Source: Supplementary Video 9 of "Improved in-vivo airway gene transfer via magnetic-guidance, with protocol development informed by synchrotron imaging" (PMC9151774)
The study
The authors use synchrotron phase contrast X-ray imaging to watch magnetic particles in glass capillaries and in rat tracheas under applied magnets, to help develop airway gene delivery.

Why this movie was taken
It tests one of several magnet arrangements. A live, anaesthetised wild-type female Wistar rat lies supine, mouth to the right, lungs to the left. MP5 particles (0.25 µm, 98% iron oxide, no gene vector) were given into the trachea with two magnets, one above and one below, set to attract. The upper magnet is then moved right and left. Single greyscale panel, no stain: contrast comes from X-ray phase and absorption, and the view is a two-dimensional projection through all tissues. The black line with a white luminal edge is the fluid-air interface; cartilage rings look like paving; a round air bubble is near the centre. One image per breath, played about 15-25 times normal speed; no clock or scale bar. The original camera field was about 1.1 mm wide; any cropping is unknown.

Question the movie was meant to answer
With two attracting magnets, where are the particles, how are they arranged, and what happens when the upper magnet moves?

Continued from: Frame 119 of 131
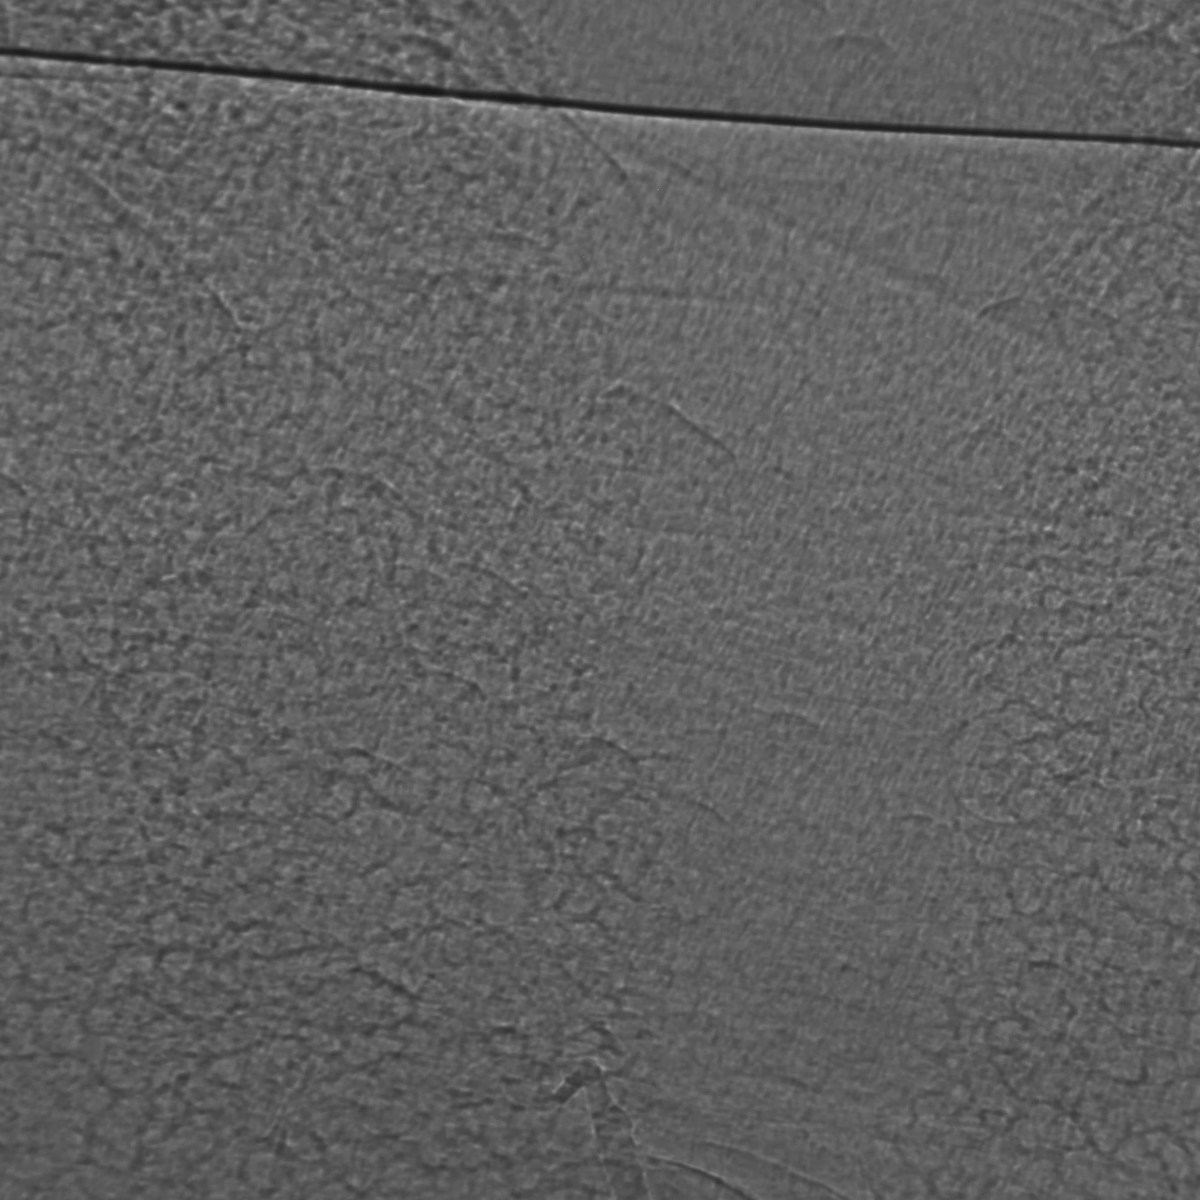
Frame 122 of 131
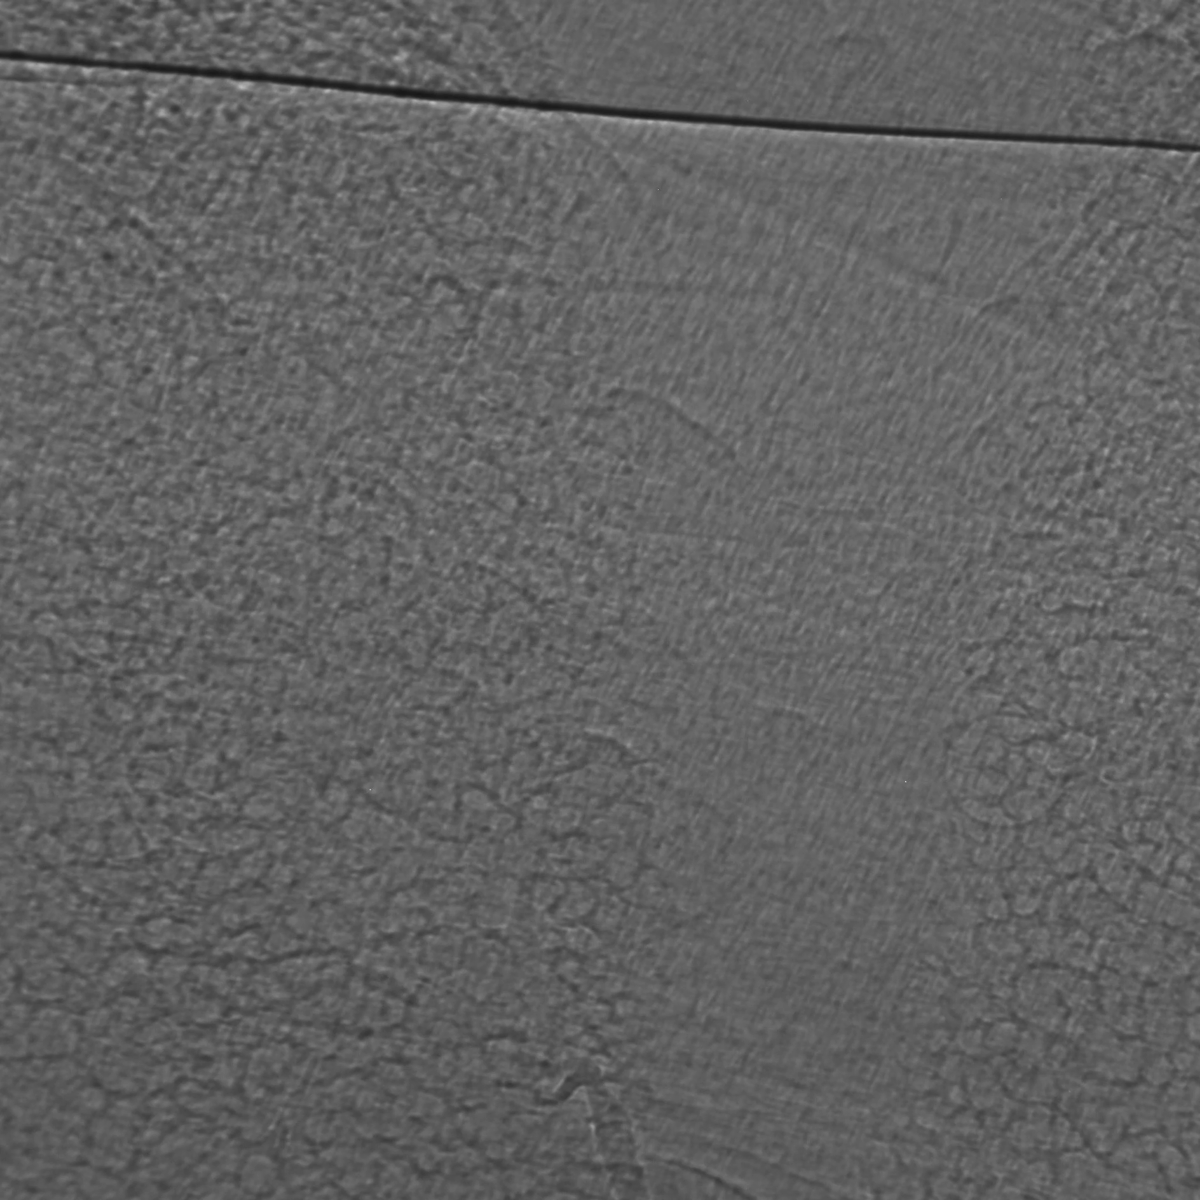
The particle strings ease a little further, to a mouthward lean of about 24 degrees, and stay there. The upper magnet has probably come to rest somewhat nearer to overhead than before.

Steep parallel streaks strengthen over the inter-ring tissue within one breath and persist through the next two. They strengthen in the tissue ventral to the lumen in the same breaths, so overlying tissue smeared by motion explains much of this change; a sharp air-fluid boundary does not exclude it, because overlying tissue can move separately from the airway. Some of the streaks within the strip are strings, but their return here does not show that chains have formed.

The ventral boundary and the cartilage move dorsally by a similar small amount, probably a slight shift of the trachea. A faint round outline at the edge of the mouth-side ring matches the bubble and stays in place, so no transport is visible.

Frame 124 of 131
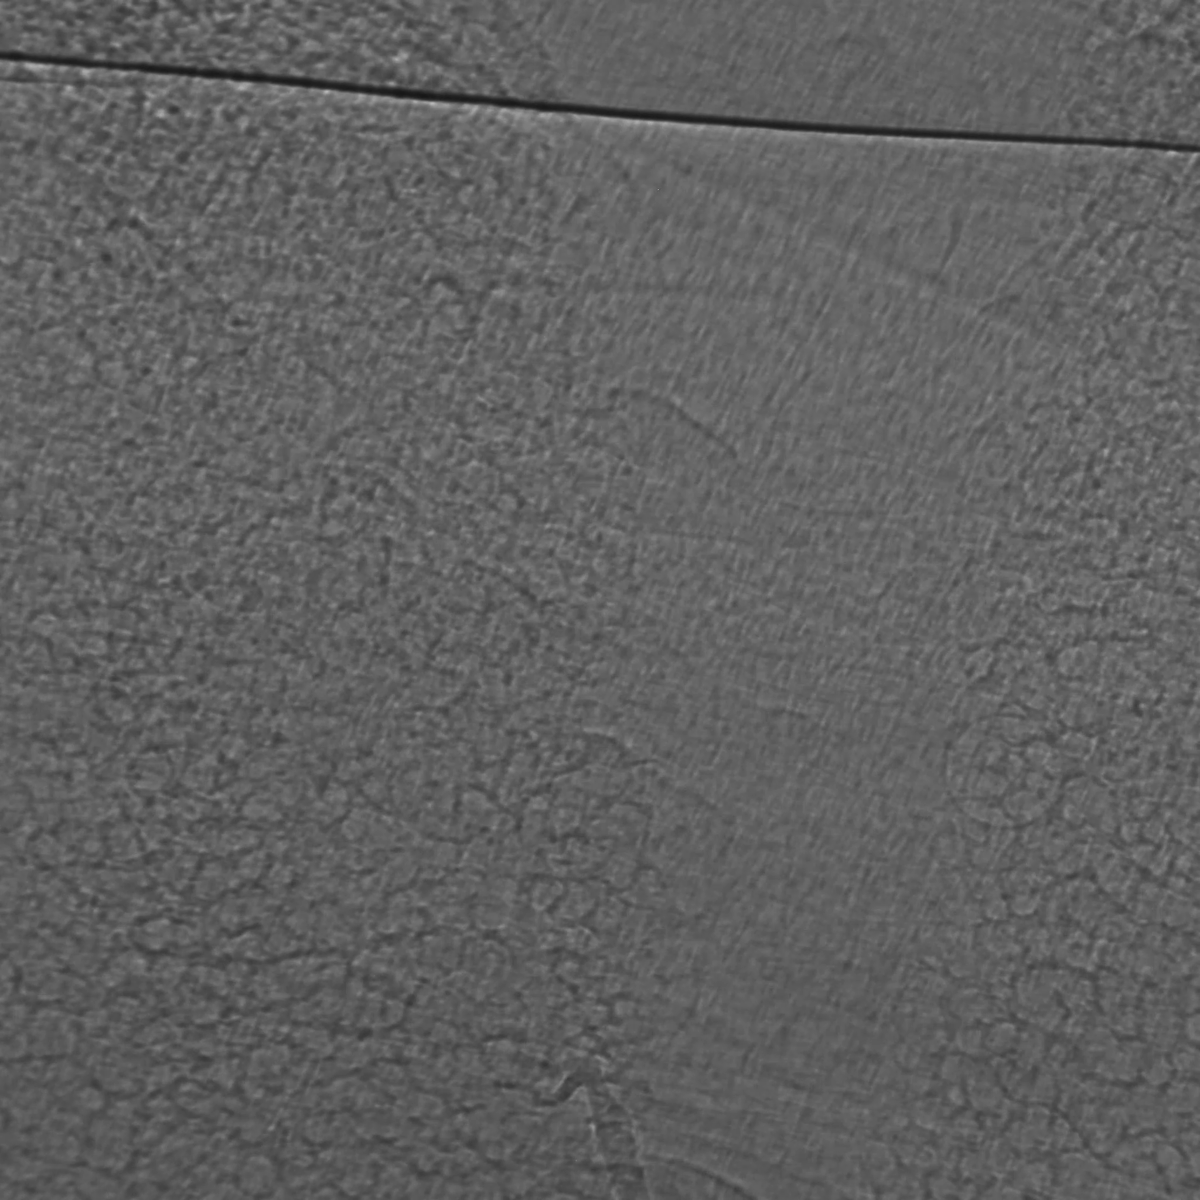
The particle strings hold their mouthward lean of about 24 degrees for two more breaths. No further turn is detectable, so the field is probably steady; the slight changes in how fine or upright the steep streaks look come mostly from the background grain, which lies at nearly the same angle and is also present in tissue ventral to the lumen. The short oblique wall line sharpens while the ventral boundary barely moves, so the airway as a whole is not blurred. The long fold nearer the ventral surface broadens again, so movement of one side wall remains possible.

A faint round outline enclosing several lacunae at the edge of the mouth-side ring is probably the bubble. It stays in place, showing no transport. With strings, wall and bubble all nearly still, neither a magnetic drive nor ciliary transport of the bubble is visible here.

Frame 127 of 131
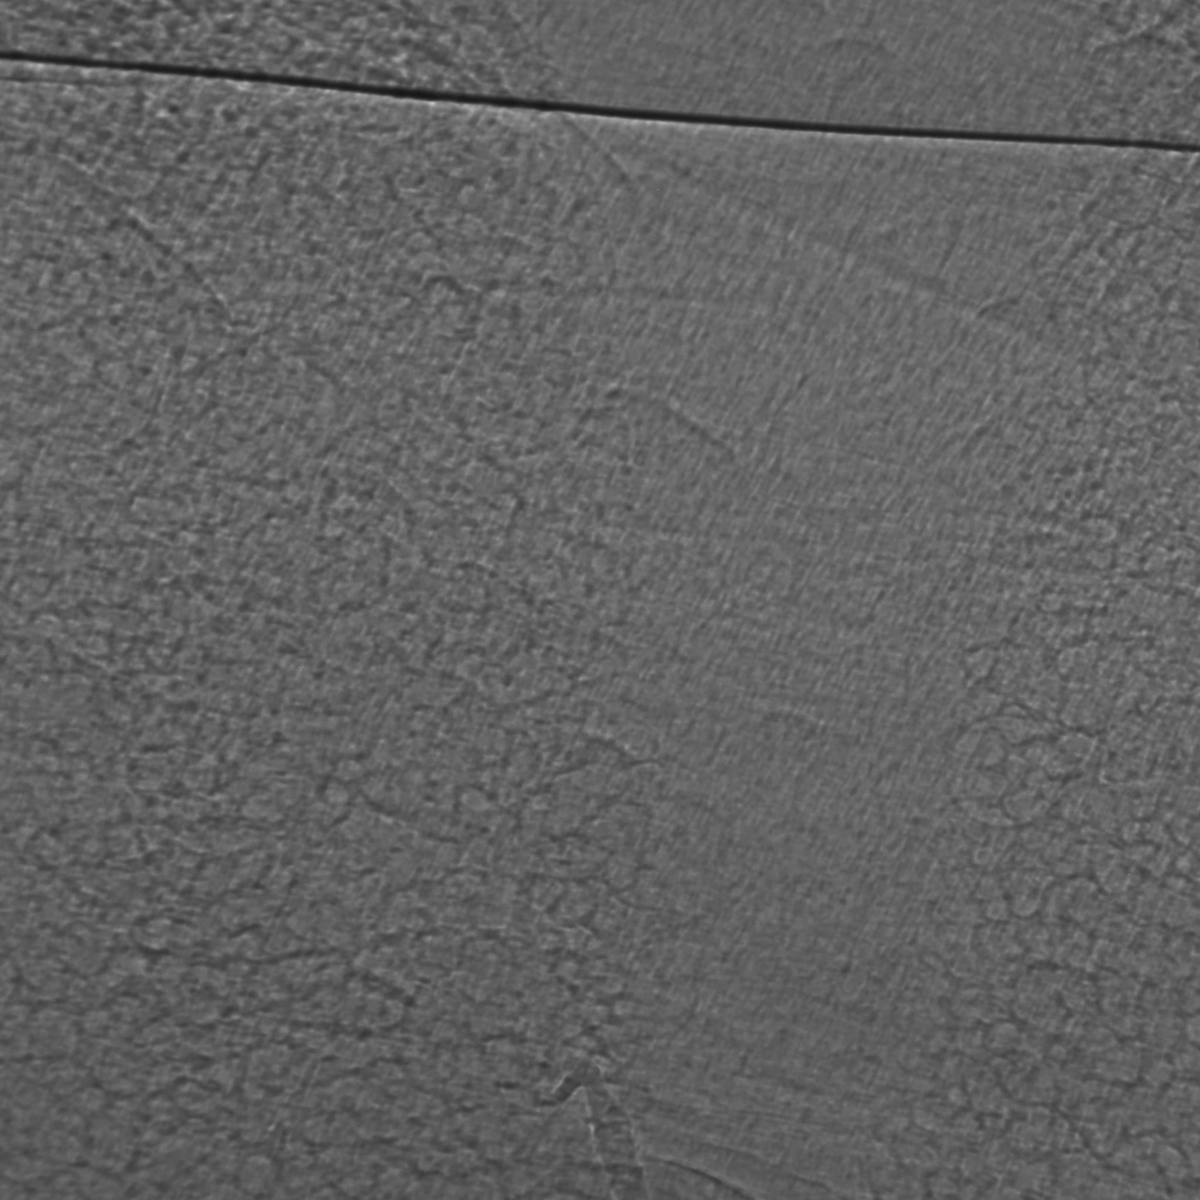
The particle strings hold a mouthward lean of about 24 degrees for three more breaths, with no net gathering, travel or turn, as expected if the upper magnet is at rest. The steep texture over the inter-ring tissue alternates between coarser and finer from breath to breath, and the tissue ventral to the lumen does so too. The oblique line over the lung-side ring sharpens, fades and returns in the same rhythm, while the ventral air-fluid boundary holds its place. The alternation therefore probably reflects small breath-to-breath movement or its timing relative to imaging, not strings following the magnet. The strings' real swings earlier were larger and smooth over many breaths.

The faint outline that is probably the bubble stays at the mouth-side ring's edge, showing no clear transport.

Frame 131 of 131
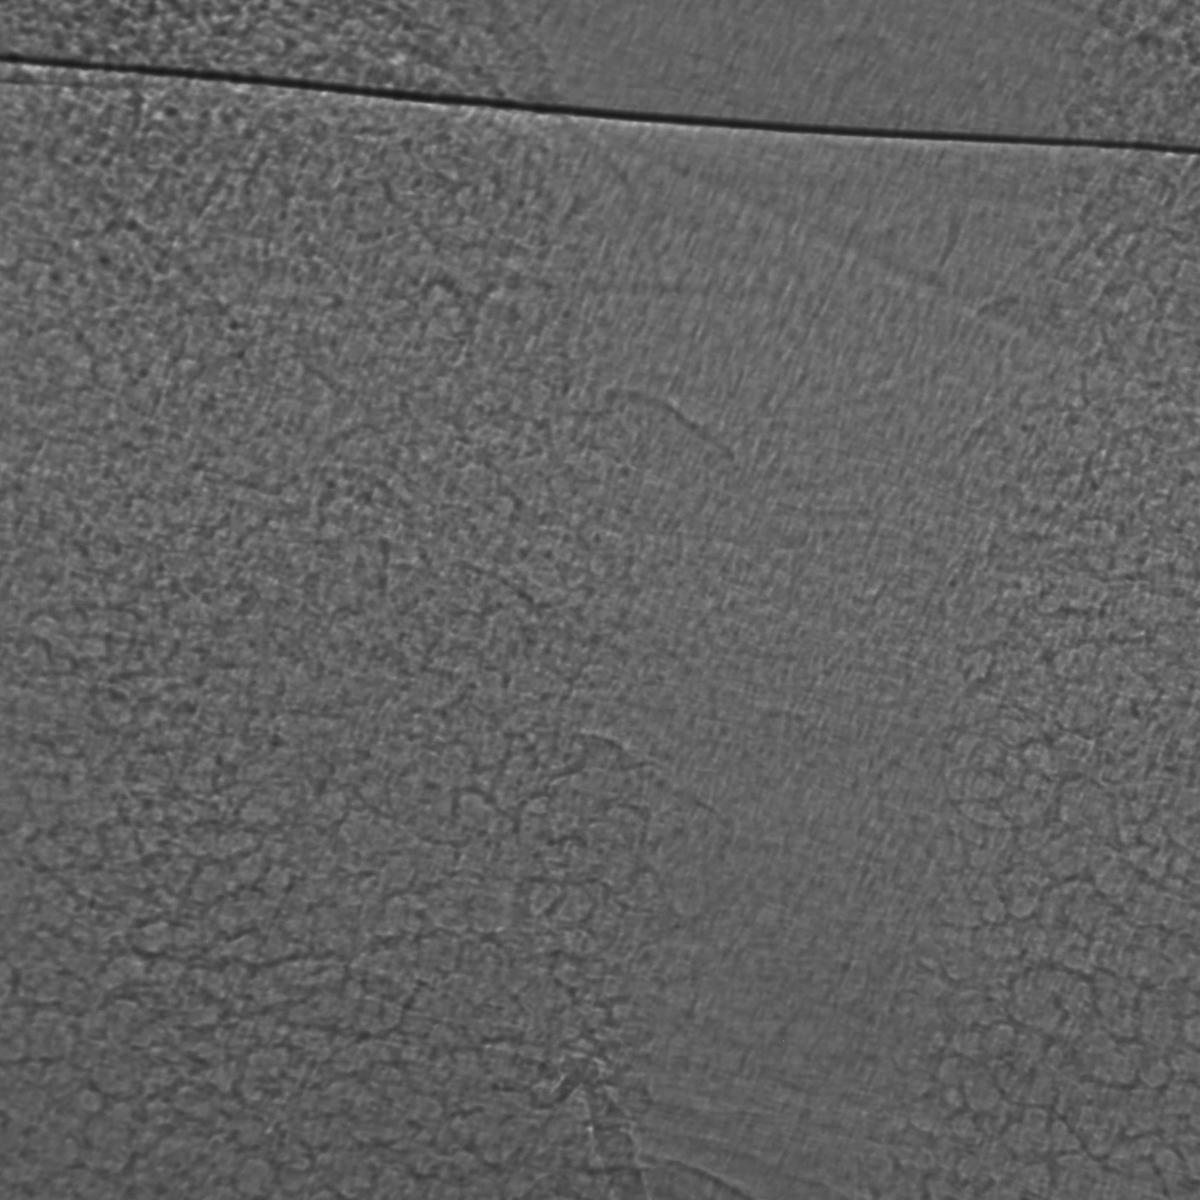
The particle strings remain in place to the end, still leaning mouthward by about 24 degrees, without gathering into a mass, travelling or turning further. The field is probably steady over these four breaths. The steep texture looks finer at the second and third images and coarser in the last, but it changes in the tissue ventral to the lumen as well. The oblique line over the lung-side ring fades and the cartilage paving changes in that same last breath, so slight movement of tissue and overlapping side walls explains this better than the upper magnet would.

The ventral boundary moves only slightly dorsally. The faint outline that is probably the bubble stays at the mouth-side ring's edge, showing no clear transport. It is smaller than in the first breaths, by about a quarter in diameter, so the trapped air has probably been dissolving or escaping slowly. The strings have been retained here through every swing, which is what magnetic holding would need to do for a gene vector, although no vector is present to show uptake.

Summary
The rat trachea stays open on its cartilage rings, its ventral air-fluid boundary smooth, while strings of magnetic particles swing back and forth. Times are in breaths, one image each. Just below the ventral surface, between the rings, the strings' ventral ends lean lungward by about 35 degrees until breath 18. They swing to a mouthward lean of 35-40 degrees (about 18-38, mostly by 30), back to a lungward lean (47-62), hold, and swing mouthward again (74-87). They hold at about 40 degrees until 112, then ease to 24 degrees by about 120.

A bubble in the surface liquid moves the same way a few breaths behind: mouthward (24-42), lungward (50-73), mouthward again (78-104) to the edge of the mouth-side ring, where it stops. A separate coarse, steep grain comes and goes throughout, but it also fills tissue outside the lumen and never turns, so it is probably overlying tissue blurred by motion.

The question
The movie answers it well. The particles form many fine, parallel strings. They are clearest near the ventral surface over the inter-ring strip; a weaker texture turning with them reaches toward the dorsal side, and the same may be hidden over cartilage. The authors' legend puts them mainly on the side walls, which this projection cannot confirm. They are not gathered into large clumps.

The strings respond to the upper magnet. They turn smoothly by about 70 degrees three times, returning to similar angles, while the fold beside them keeps its direction and tissue ventral to the lumen shows no such turn. Chain-like assemblies align with an applied field (PMC6613115), so the ventral ends most likely follow the magnet. The magnet is out of view, so its position is inferred from the strings. The strings persist, so the particles are turned and held and not swept away.

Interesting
First, the bubble's speed follows the strings' turning with a delay of about four breaths (correlation about 0.84 over breaths 1-113). Turning strings may push it or stir the surface liquid like large artificial cilia. The trachea also shifts as the strings swing, so liquid displaced by pressure on the neck is the main alternative. I am confident of the association and only moderately of the cause; an unmagnetised dummy moved identically would test it.

Second, the bubble goes farther mouthward after the second swing than the first and keeps creeping while the strings stand still (about 91-104). Cilia may add a slow mouthward drift to the magnetic swing. Confidence is low; the same bubble path after ciliary arrest would decide.

Third, the bubble shrinks by about a quarter in diameter, more than half its volume if spherical. Air dissolving into the surrounding liquid or leaking into the lumen would explain it; I favour dissolution, weakly. A change of shape is possible, and a second view would show it.

